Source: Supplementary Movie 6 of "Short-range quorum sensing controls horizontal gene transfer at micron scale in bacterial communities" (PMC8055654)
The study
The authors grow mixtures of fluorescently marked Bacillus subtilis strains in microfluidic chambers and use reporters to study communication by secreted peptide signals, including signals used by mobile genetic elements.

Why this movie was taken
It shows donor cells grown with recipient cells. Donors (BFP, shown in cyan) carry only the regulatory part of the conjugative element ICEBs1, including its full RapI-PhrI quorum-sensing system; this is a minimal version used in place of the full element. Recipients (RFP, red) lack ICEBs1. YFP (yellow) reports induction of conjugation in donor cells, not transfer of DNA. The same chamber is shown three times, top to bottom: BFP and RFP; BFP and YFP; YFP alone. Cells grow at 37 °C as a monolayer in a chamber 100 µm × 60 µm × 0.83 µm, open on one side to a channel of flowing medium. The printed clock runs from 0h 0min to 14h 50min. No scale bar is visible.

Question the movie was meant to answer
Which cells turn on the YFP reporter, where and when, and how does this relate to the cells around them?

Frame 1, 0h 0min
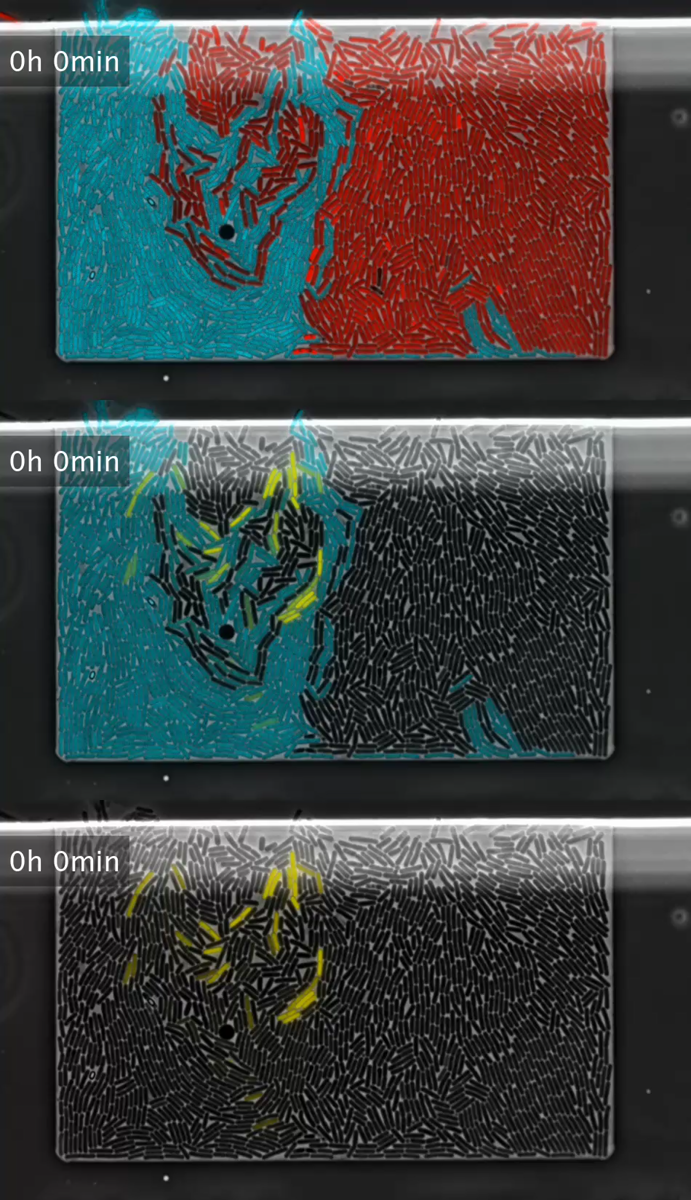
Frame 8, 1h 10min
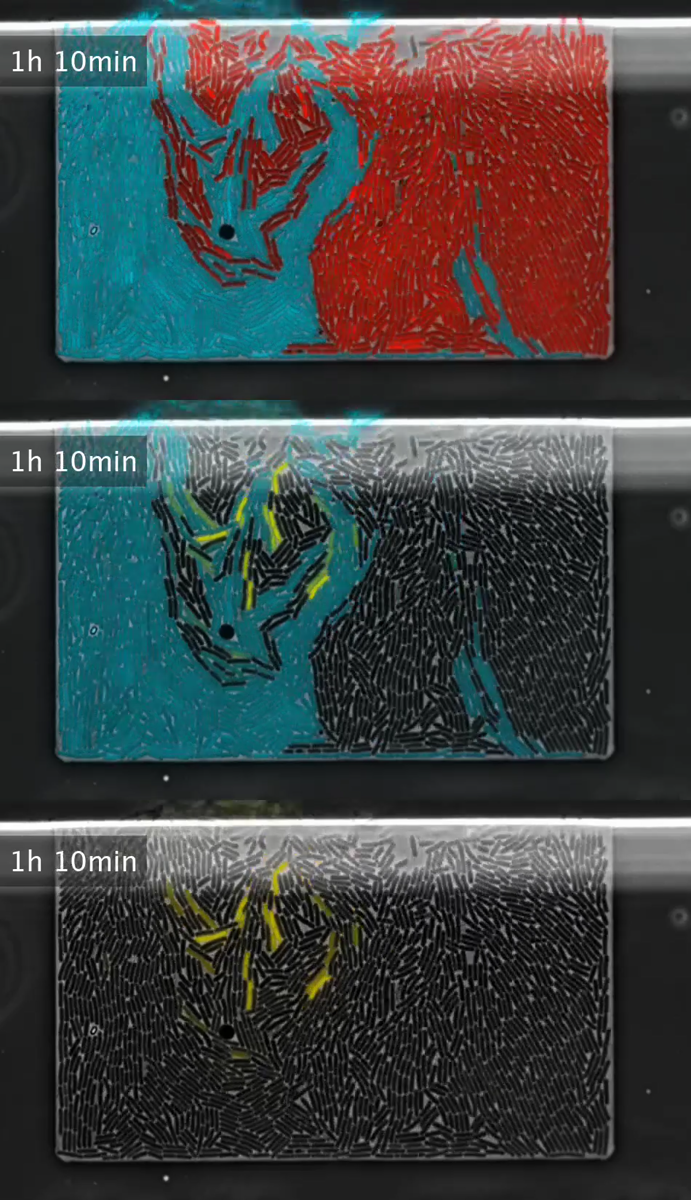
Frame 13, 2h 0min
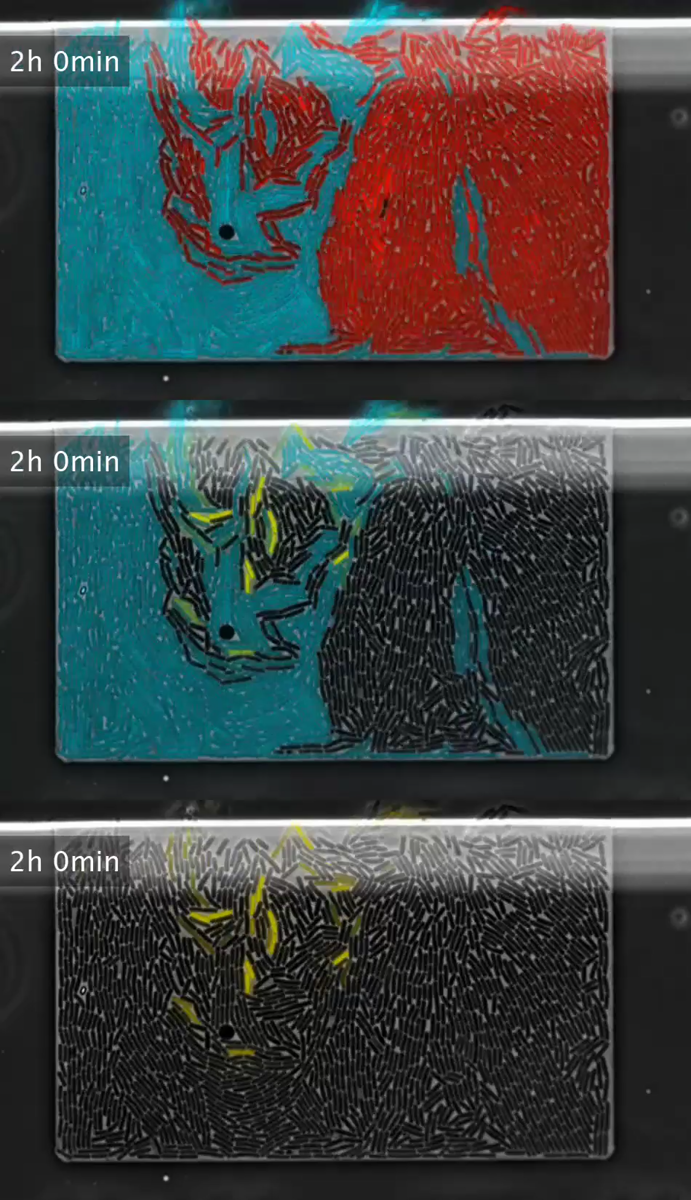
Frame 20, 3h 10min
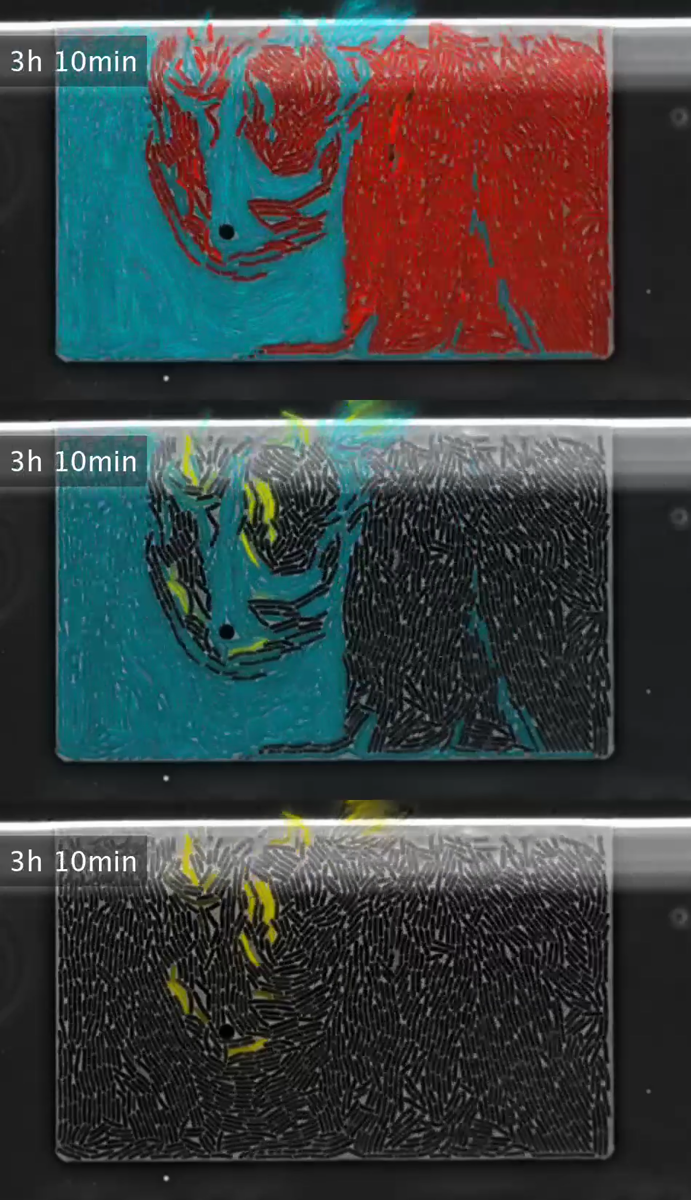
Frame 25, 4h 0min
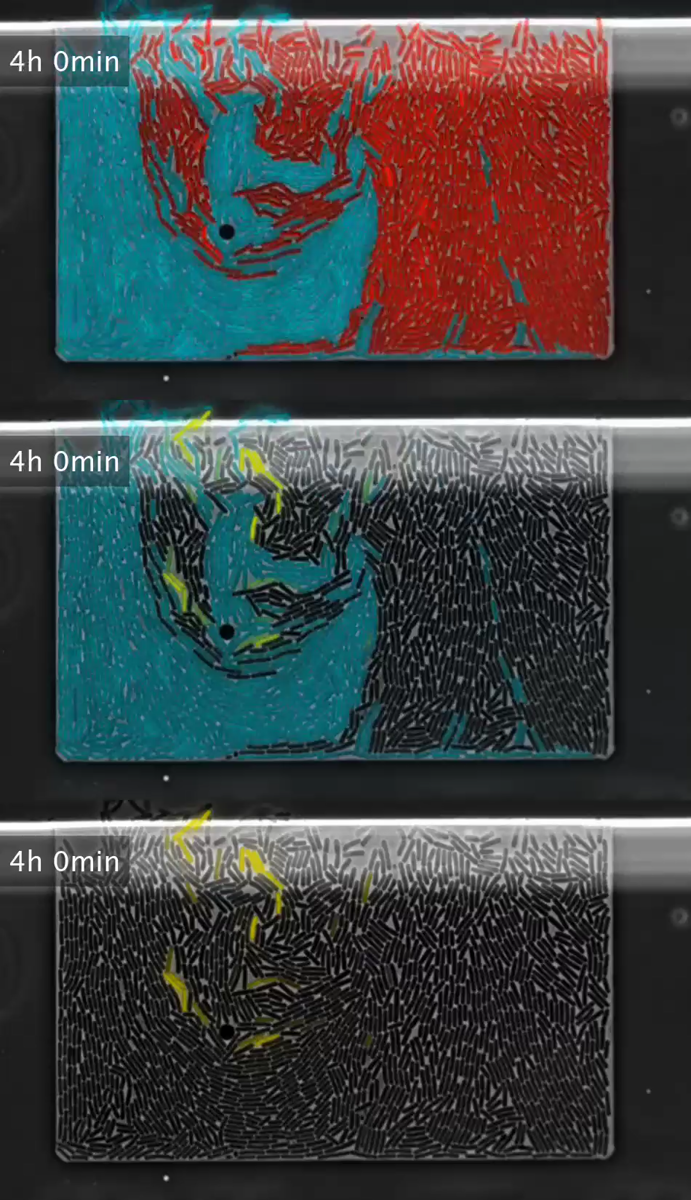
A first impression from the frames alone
Two possible routes to induction with different fates: crowd-induced donors vanish, border-induced donors grow. Seen: a few donors become positive several µm inside donor-rich regions (faint cells early, the cell of about frames 31-43, another near frames 51-55), and several disappear within one 10 min frame. Border donors usually elongate with undiminished YFP and leave through the opening. Established: DNA damage activates ICEBs1 independently of RapI and can induce lytic prophages. Inference: rare crowd induction may be a damage route and border induction a RapI route. The numbers are small.

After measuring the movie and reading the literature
Some lone switched-on donors in the crowd vanish
Of eight donor bacteria seen with the conjugation reporter on well away from recipients, four vanished abruptly between two frames and four reached the chamber opening; at least four positives beside recipients vanished too, so a difference in fate between the two places is suggested but not proved, and the cause is untested.

What cannot be tested comes first: this movie has no death dye, SOS marker or mutant, and loss of uninduced donors was not measured. Lysis, DNA damage and prophage are inferences.

Most reporter-positive donors sit against recipients, but eight were seen further away in Movie 6. Four vanished within one 10-min frame; four reached the opening and cannot be scored. The four began about 3 to 18 um from recipients, although one had drifted to 1.3 um by its last frame. Their YFP was rising or level, neighbours stayed sharp, and two left yellow specks, one with a gap. Bleaching or defocus would not do this. A fifth vanishing cell was only about 1 um from recipients.

The contrast with border donors is weak. Pocket positives elongate and persist for 20 or more frames, but at least four border positives vanish, three of them bright cells in the back-wall group that the first reader counted with the crowd. The loss-rate difference ranges from p about 1e-5 to p = 0.39 depending on classes and denominators.

Other ICEBs1 movies agree in part. At least three deep positives vanish in Movie 5 and two in Movie 7. But Movie 5 also has a deep positive lasting from frame 43 to 72, and a second group that persists and separates into two objects. One faint cell in each movie lost summed YFP before vanishing, so fading is possible there. The phi3T reporter, without ImmR/ImmA, showed only two faint one-frame detections.

The source paper already suggests that positives in large producer clusters come from DNA damage through RecA and ImmA, and plots a small induction floor without recipients. I found no account of their fate. Nearest outside work shows SPbeta/PBSX lysis 100-200 min after UV, later than the 50-110 min seen here in three cells with visible onset, and that SOS raised by ICEBs1 did not induce prophages in those strains. Tn916-active cells die in time-lapse, but the Movie 6 donor carries only regulatory genes.

Best reading: some damaged donors switch on Pxis without RapI and some then lyse. RapI-PhrI noise, lysis of any long-induced donor, and background death remain open. What is left as new is narrow: some deep positives vanish, so part of the donor-only induction floor may be dying cells. RapI-null, recA and prophage-cured donors with an SOS reporter and a death dye would decide.

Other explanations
1. Any long-induced or high-YFP donor is liable to lyse, whatever its position (30%). For: three bright back-wall border donors vanish. Against: pocket positives persist 20 or more frames, while B, C1 and D vanish when still dim. Untested: cause of loss.
2. Background death unrelated to induction (15%). Not excluded: negative donors were not tracked, and this control is missing. Against: all 4 deep positives that stayed in the Movie 6 chamber were lost while the donor block stayed full.
3. Noise in rapI-phrI expression or failed PhrI uptake switches on RapI in the crowd, with or without sickness (20%). Not excluded; needs RapI-null donors.
4. Artefact: bleaching, focus, display threshold or leaving the plane (about 5% for Movie 6 A-D). Against: YFP rising or level to the last frame, neighbours sharp, chamber 0.83 um deep, specks left by B and D. More possible for Movie 5 b and Movie 7 c, which dim or move into the glare.
These overlap and do not sum to 100%.

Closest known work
Nearest: PMC8055654 (source, opened). Same movie, and it already proposes DNA damage for positives in large clusters. Left as new: only their fate, 4 of 8 vanishing abruptly in Movie 6.
PMC11841131 (opened): ImmA is activated by RecA-dependent damage or RapI; UV lysis needs SPbeta/PBSX; ICEBs1 activation raises SOS in about 18% of cells against under 2% without the element. Same: two routes, and SOS lysis by prophage. Differs: no crowd/border comparison, bulk lysis curves, full or mini ICE.
PMC9632896 (passages opened): Tn916-active B. subtilis stop dividing and die in time-lapse (91% of 34 PI-positive). Same: reporter-positive cells die. Differs: needs Tn916 genes, absent here.
Auchtung et al. 2005 PNAS (cited in the supplement, not opened).
PMC9578413, PMC6158512 (search openings only): ICEBs1 transfer in biofilms.

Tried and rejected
Automatic vanish detector: flagged 24 of 837 blob-frames, missed C1 because a positive neighbour filled the search window, and flagged moved or exiting border cells; used only to list candidates. Simple tracker: failed to start on A, B, D and the right wall cell and merged the wall cluster, so those fates come from detections and strips. Events at f13, f24-25, f36-37 and f70 treated as movement, exit or ambiguous. Not done: loss rate of negative donors (only B leaves an obvious gap, so a phase-gap count would be insensitive), and border/crowd rates in Movies 5 and 7. Withdrawn from the first draft: 'burst' as a description, the Movie 5 long cell as evidence of blocked division (length includes glow, and another group there separates in two), and the claim that position predicts fate.

